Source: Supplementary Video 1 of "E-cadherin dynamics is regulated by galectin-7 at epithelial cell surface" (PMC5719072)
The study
The authors use HaCaT cells, an immortalised human keratinocyte line that forms a monolayer, to ask whether galectin-7, a small soluble lectin of stratified epithelia, plays a part in collective cell migration and cell-cell adhesion. They compare control cells with clones in which galectin-7 is reduced by a stable shRNA.

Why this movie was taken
It is the control of a pair; the other movie shows the galectin-7-depleted clone shGal7 #2. Cells were grown to confluence against a PDMS insert on a fibronectin matrix, the insert was removed to leave a free edge, and the cells were filmed on a Nikon Biostation for 24 h. Single panel, greyscale transmitted light (it looks like phase contrast), no fluorescent marker. At the start the monolayer is at left and the cell-free area at right. The printed clock runs from 00:00 to 24:00 (hours:minutes); 241 frames, so about 6 min apart if evenly spaced. No scale bar is shown.

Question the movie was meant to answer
How do control keratinocytes at and behind a free edge behave over 24 h, individually and relative to their neighbours?

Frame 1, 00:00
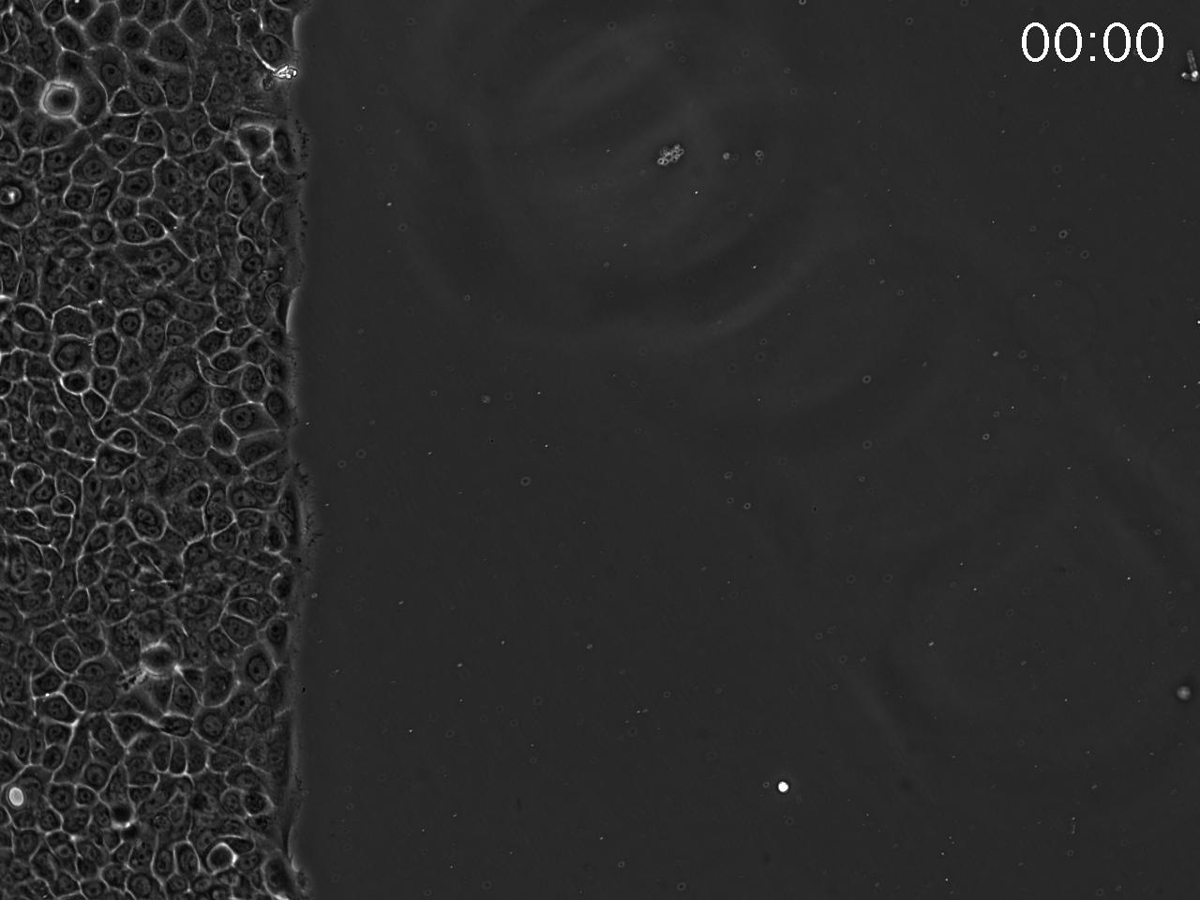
HaCaT keratinocytes form an epithelial sheet held together by cadherin junctions and desmosomes and anchored to fibronectin through integrins. In a confluent sheet, neighbours on every side limit crawling. Removing the insert frees one side of the border cells without the tearing of a scratch, and epithelia typically respond with Rac- and Arp2/3-driven lamellipodia at the edge, while junctions coupled to actomyosin pass pulling forces to the rows behind. The experiment asks how well these control cells, with normal galectin-7, coordinate that movement; galectin-7 itself is not visible here.

At present the sheet is still in its confined state. The cells are tightly packed polygons, most with a clear nucleus and nucleoli, and contacts look continuous, although phase contrast shows borders and not junction proteins. Sizes vary, and one large cell a few rows back may hold more than one nucleus. A few rounded, bright cells could be dividing or dying. The front keeps the straight outline of the insert, and several border cells lie elongated along it. A thin, flat fringe already extends beyond their bodies in places, probably early lamellae, though it could be cytoplasm that had spread against the insert. No leader cells or fingers have formed, and a single frame cannot show motion.

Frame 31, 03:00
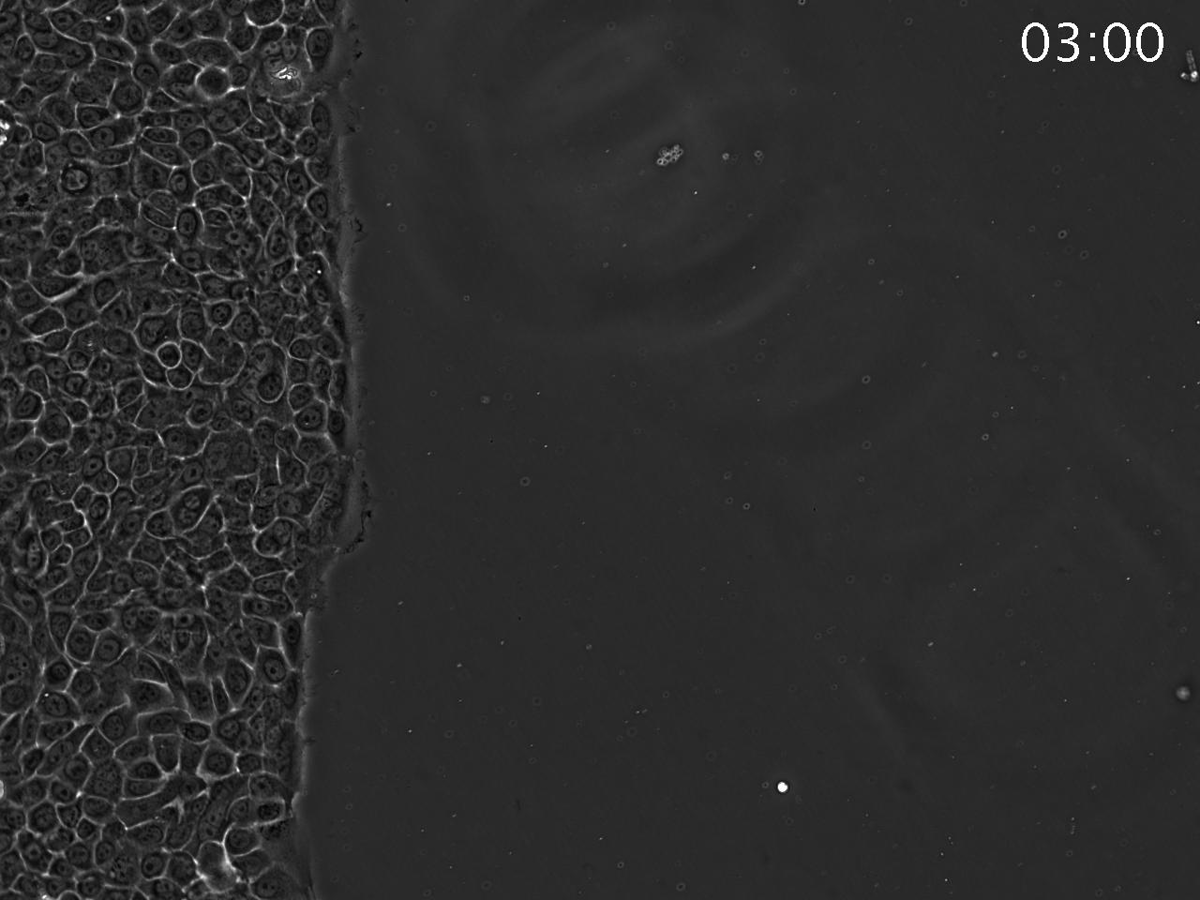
The sheet has begun to migrate collectively, but unevenly. Along the upper two-thirds of the border the front advances about one and a half cell diameters, mostly in the first two hours, led by broad, flat lamellae with ruffled tips. This supports reading the early fringe as lamellae, probably Rac-driven and gripping fibronectin. Rows behind travel too: the large cell, probably multinucleate, moves toward the edge at least as far as the front does. So deeper cells are not simply left stretching behind the border, and either junctional pulling or their own crawling could carry them.

The lower front barely gains ground, leaving a step. A protrusion near its end extends by about 02:00, then retracts or slides out of view, and a bright body on the sheet there drifts forward, then rearward. This hints at swirling flow that cancels net advance. Contacts look unbroken and no cell detaches.

Cells also divide while the sheet moves: one behind the lower front rounds by 01:36, shows a plate-like bar, probably metaphase chromosomes, around 02:00, and splits by 02:24.

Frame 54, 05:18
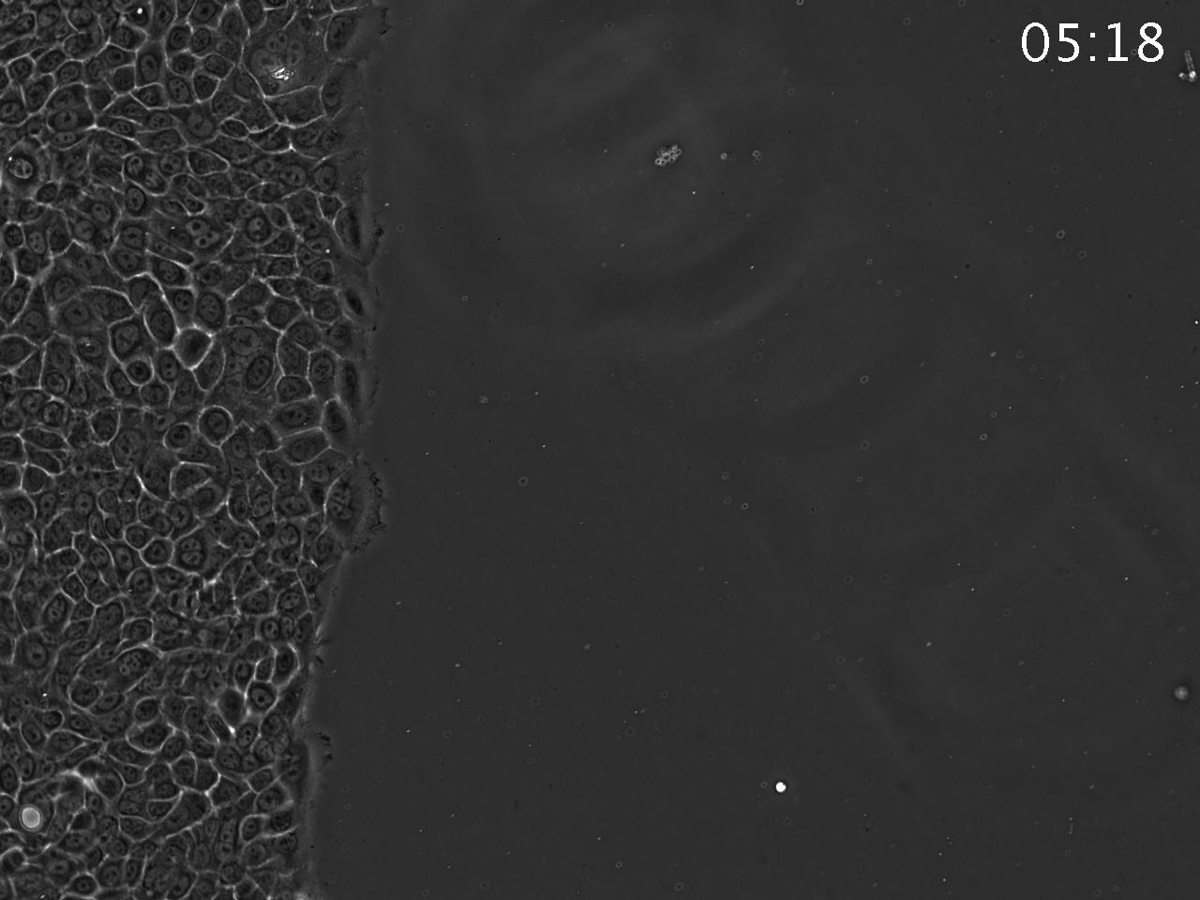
The sheet is shearing internally and its net advance has almost stalled. The border gains only about a third to half a cell diameter in over two hours, mostly by lamellae spreading, while border-cell bodies stay nearly still. Deep rows in the upper sheet flow away from the edge by about one cell diameter, and one conspicuous ring-shaped cell there by nearly two. Lower down, a bright rounded cell or body is carried toward the edge. These opposed paths strengthen the case for swirling flow, probably because crawling cells drag neighbours through intact junctions. A large, multinucleate cell near the upper border also gains nothing, as expected if it stays coupled to a stalled edge.

At the old step, one border cell spreads a broad, ruffled lamella and bulges slightly forward, perhaps becoming a leader, but no finger follows yet. Cells below it smooth the step into a slope, and a new lamella opens farther down the lagging border.

Cells divide behind the front without visible gaps: one holds a metaphase-like bar from 04:00 and splits by 04:36, and another separates paired bars at 05:18.

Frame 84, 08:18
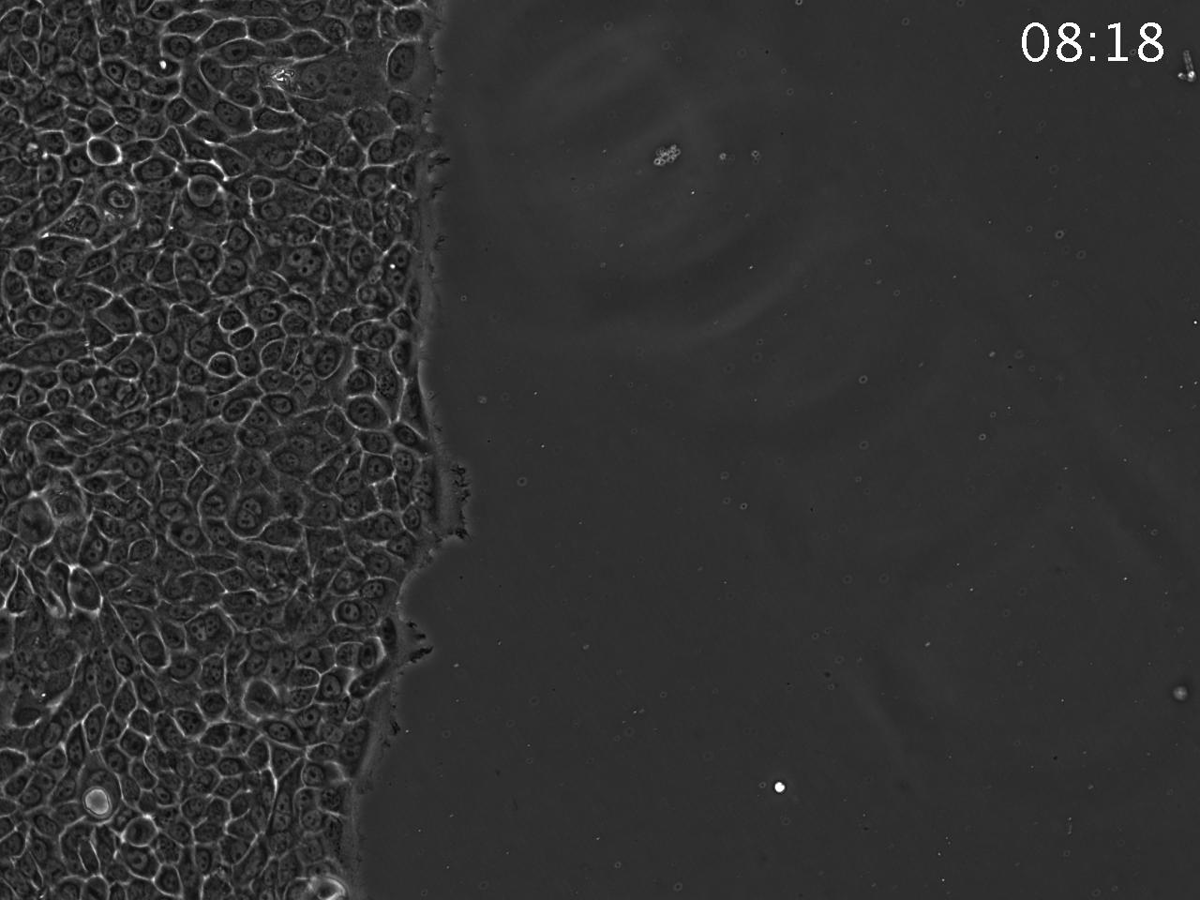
The sheet now converts more of its internal motion into forward migration, with deep rows travelling as far as the border. The front gains roughly two cell diameters, slightly more at the bulge, and a bright rounded body far behind the lower border is carried about two. The ring-shaped cell that had been retreating now heads toward the edge by about three, so its earlier backward flow was transient.

The ruffled cell at the old step keeps its broad lamella and projects farther, strengthening the leader reading, though it heads only a short bulge. From about 06:18 a second lamella grows below it. The border between them forms a smooth concave arc, perhaps tensed by a contractile actomyosin cable.

The multinucleate cell near the upper border stretches forward, its nuclei sliding past bright granules that stay in place, so the granules probably lie on the substrate and not in the cell.

Rounded cells still appear within an unbroken sheet. One in the upper sheet holds a metaphase-like bar from about 06:24 and splits by 07:00; a cluster that rounds nearby and collapses by 06:48 is harder to read.

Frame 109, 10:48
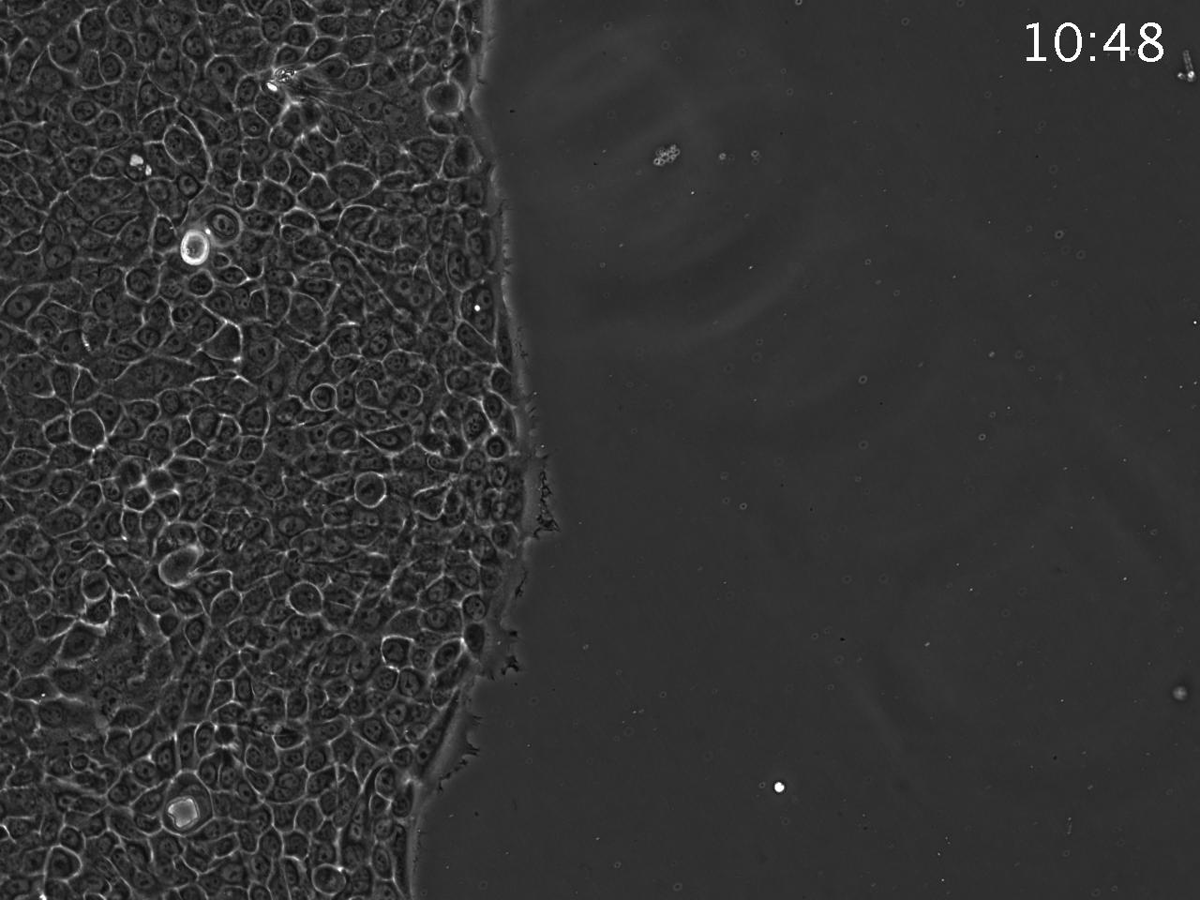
The sheet now migrates more coherently, with deep cells keeping pace with or outrunning the border. The front gains roughly two to three cell diameters. The bright body behind the lower border travels about as far, and the ring-shaped cell moves toward the edge even faster than the upper front. The deep sheet is therefore not merely stretched by border traction; deep cells probably crawl themselves, with junctions aligning their direction.

The concave arc between the two lamellae advances most and almost disappears, turning the bulge into a broad shoulder. The suspected leader keeps its ruffled lamella but founds no finger, which weakens that reading. Its neighbours probably catch up through their own protrusions, helped by tension along the border.

Beside the ring-shaped cell, another cell rounds up by 10:00, then shrinks and becomes very refractile. With bright granules beside it, death or extrusion is plausible, though mitosis remains possible. No gap opens around it, so neighbours preserve the sheet's visible continuity.

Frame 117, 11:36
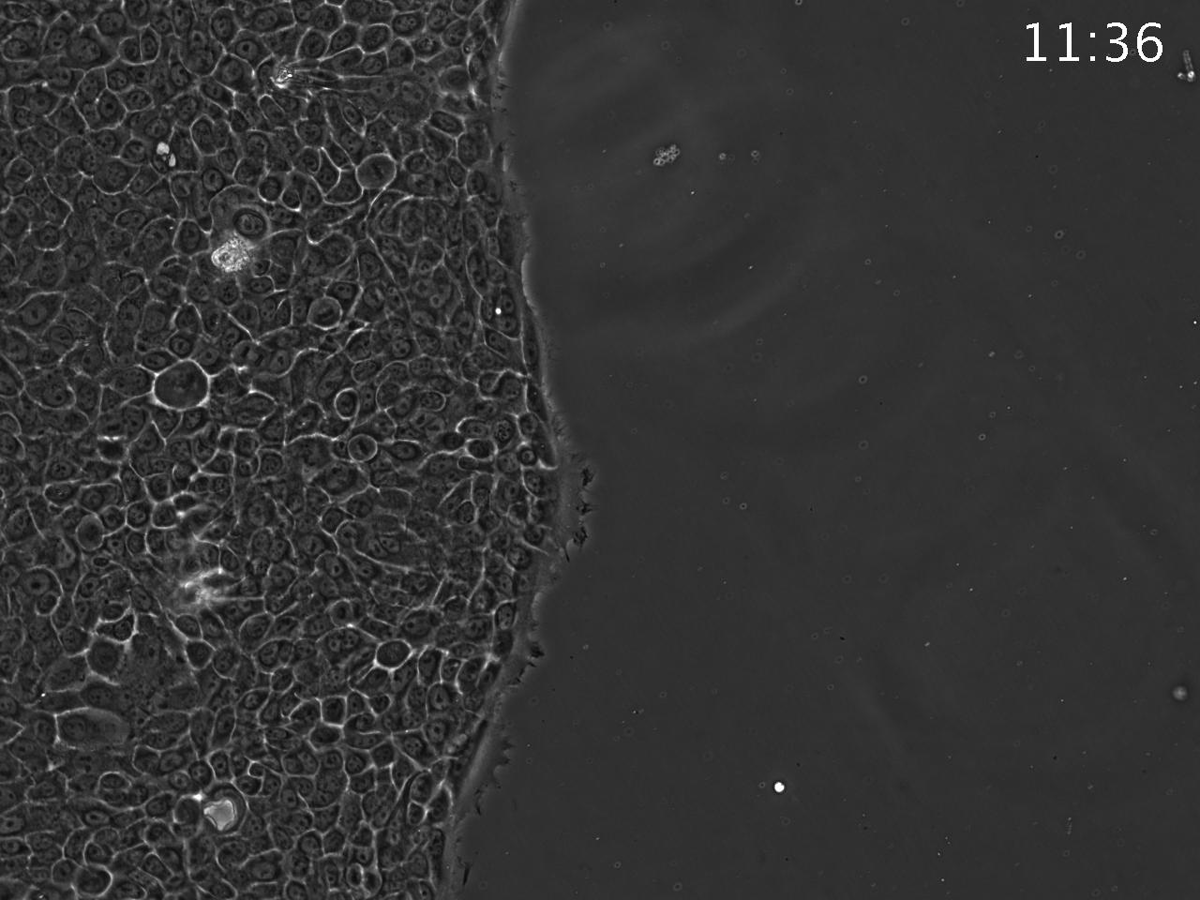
The sheet keeps migrating as a coherent body while it loses at least one deep cell and gains others by division. The refractile cell beside the ring-shaped cell breaks up by 11:06 into a lumpy, granular mass, with no daughter pair. That favours death over mitosis, most likely apoptotic blebbing, though the cause is not visible.

Farther back, a domed cell loses its smooth outline around 11:30 and becomes a blurred, bright patch with streaks running through the cells around it. It may be collapsing or being extruded, with neighbours pulled inward by actomyosin; this is less certain. Neither site opens a gap. Near it, a rounded cell lines up a metaphase-like bar by 11:12, separates paired bars at 11:30 and is two cells by 11:36. Between the two sites a large cell rounds up sharply by 11:36, probably entering mitosis, though swelling would look similar.

The front gains about one cell diameter, slightly more at the lower shoulder, and the dying cell and the body behind the lower border are carried about as far. Local loss therefore does not visibly interrupt transmission of movement, which suggests that surviving neighbours stay coupled.

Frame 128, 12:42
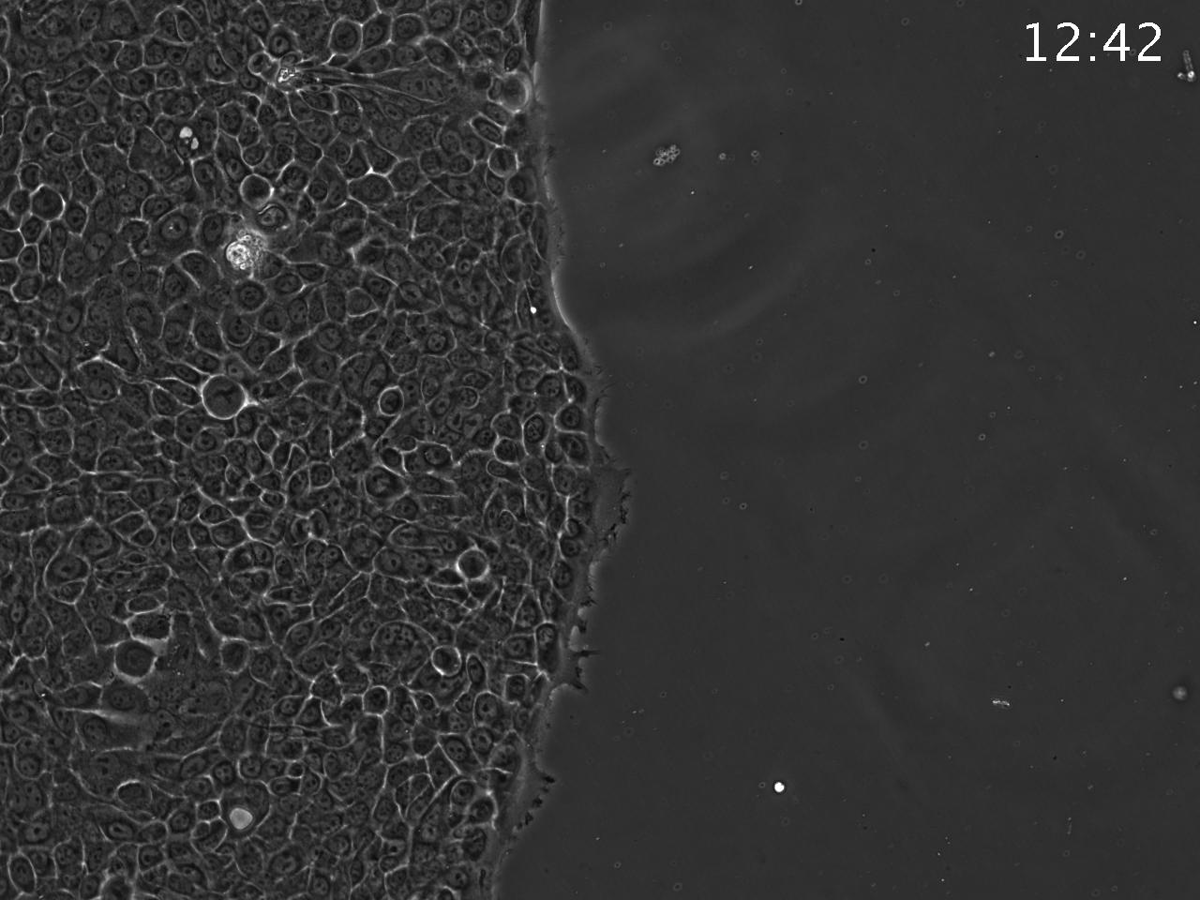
The sheet advances about one cell diameter in its upper part and about one and a half along the lagging lower border, where several ruffled lamellae now push outward; the suspected leader holds its lamella without founding a finger. This favours many border cells sharing traction.

Behind them, the sheet heals a loss. The blurred, collapsing cell is gone by 11:48, and borders then converge on a small bright point in a brief rosette. That strengthens the extrusion reading, probably with neighbours closing the space by actomyosin contraction and crawling.

The large rounded cell is in mitosis. From about 12:00 its interior shows a dark chromosome plate that is bent into a three-armed shape, which suggests a spindle with more than two poles and could explain why it is still undivided after an hour. Bright borders radiate from it like spokes, suggesting that it remains attached to neighbours under tension. Another cell ahead of the ring-shaped cell rounds by 11:48 and appears to split by 12:30.

The apoptotic-looking remnant and the body behind the lower border now lag, advancing only about half a cell diameter, so they may be only loosely attached to the moving sheet.

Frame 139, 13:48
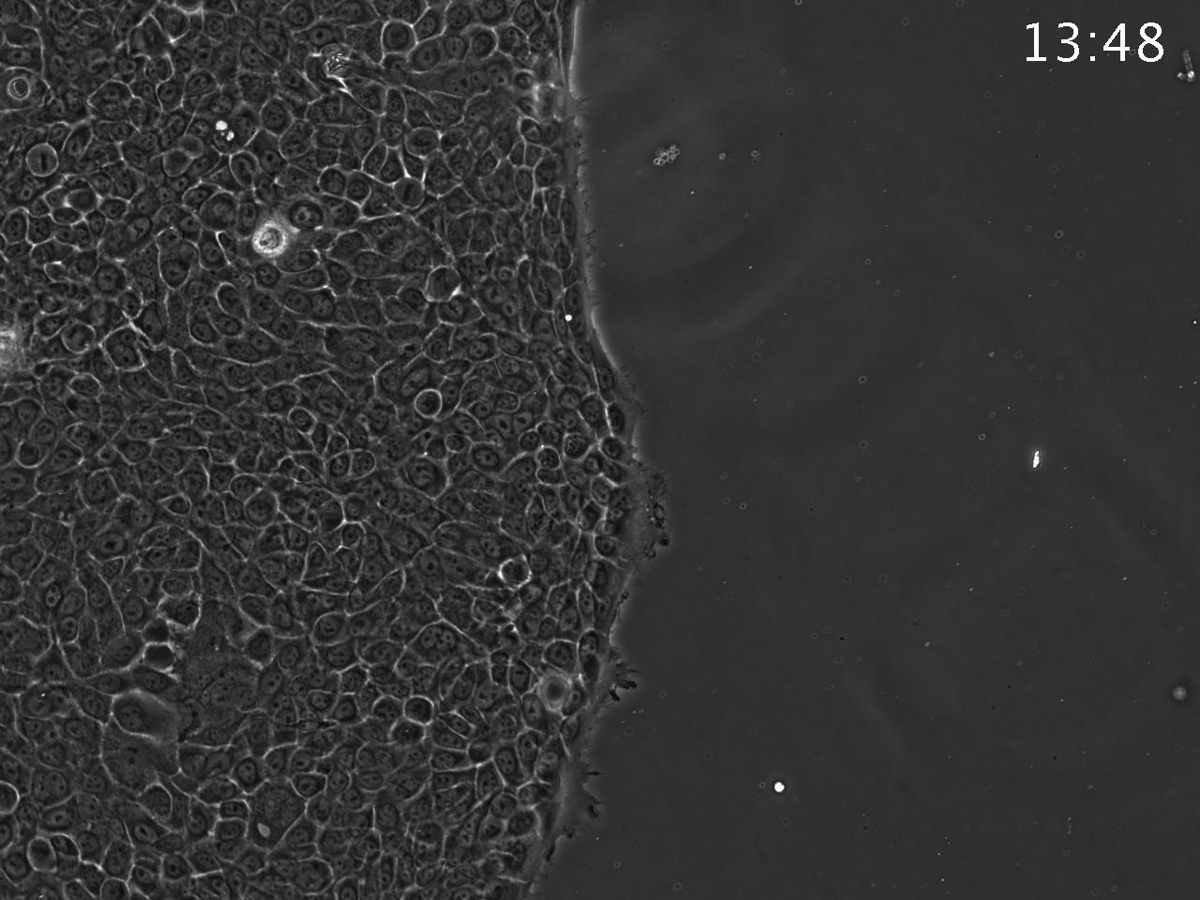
The sheet now migrates almost as one block. The front gains a little over one cell diameter at both its upper and lower parts, and the ring-shaped cell and other cells far behind it travel about as far, so earlier shear has largely given way to shared direction, probably through deep-cell crawling aligned by junctions. The ruffled border cells keep their lamellae, and the suspected leader gains no more than its neighbours.

The large rounded cell divides, apparently into three. Its three-armed plate persists until 12:54; at 13:00 the chromosomes part into one mass on one side and two on the other, and by 13:12 three dark cell bodies sit around a bright shared contact. They flatten into the epithelium from 13:18, as the spokes disappear. A three-way division probably reflects extra spindle poles and would tend to leave daughters with unequal chromosome sets; the spindle itself is not visible. Its neighbours keep their contacts throughout.

Other domed cells appear near the lower front and at the upper border. Deeper, a rounded cell holds a bar resembling a metaphase plate from 13:30, so proliferation continues within an unbroken sheet.

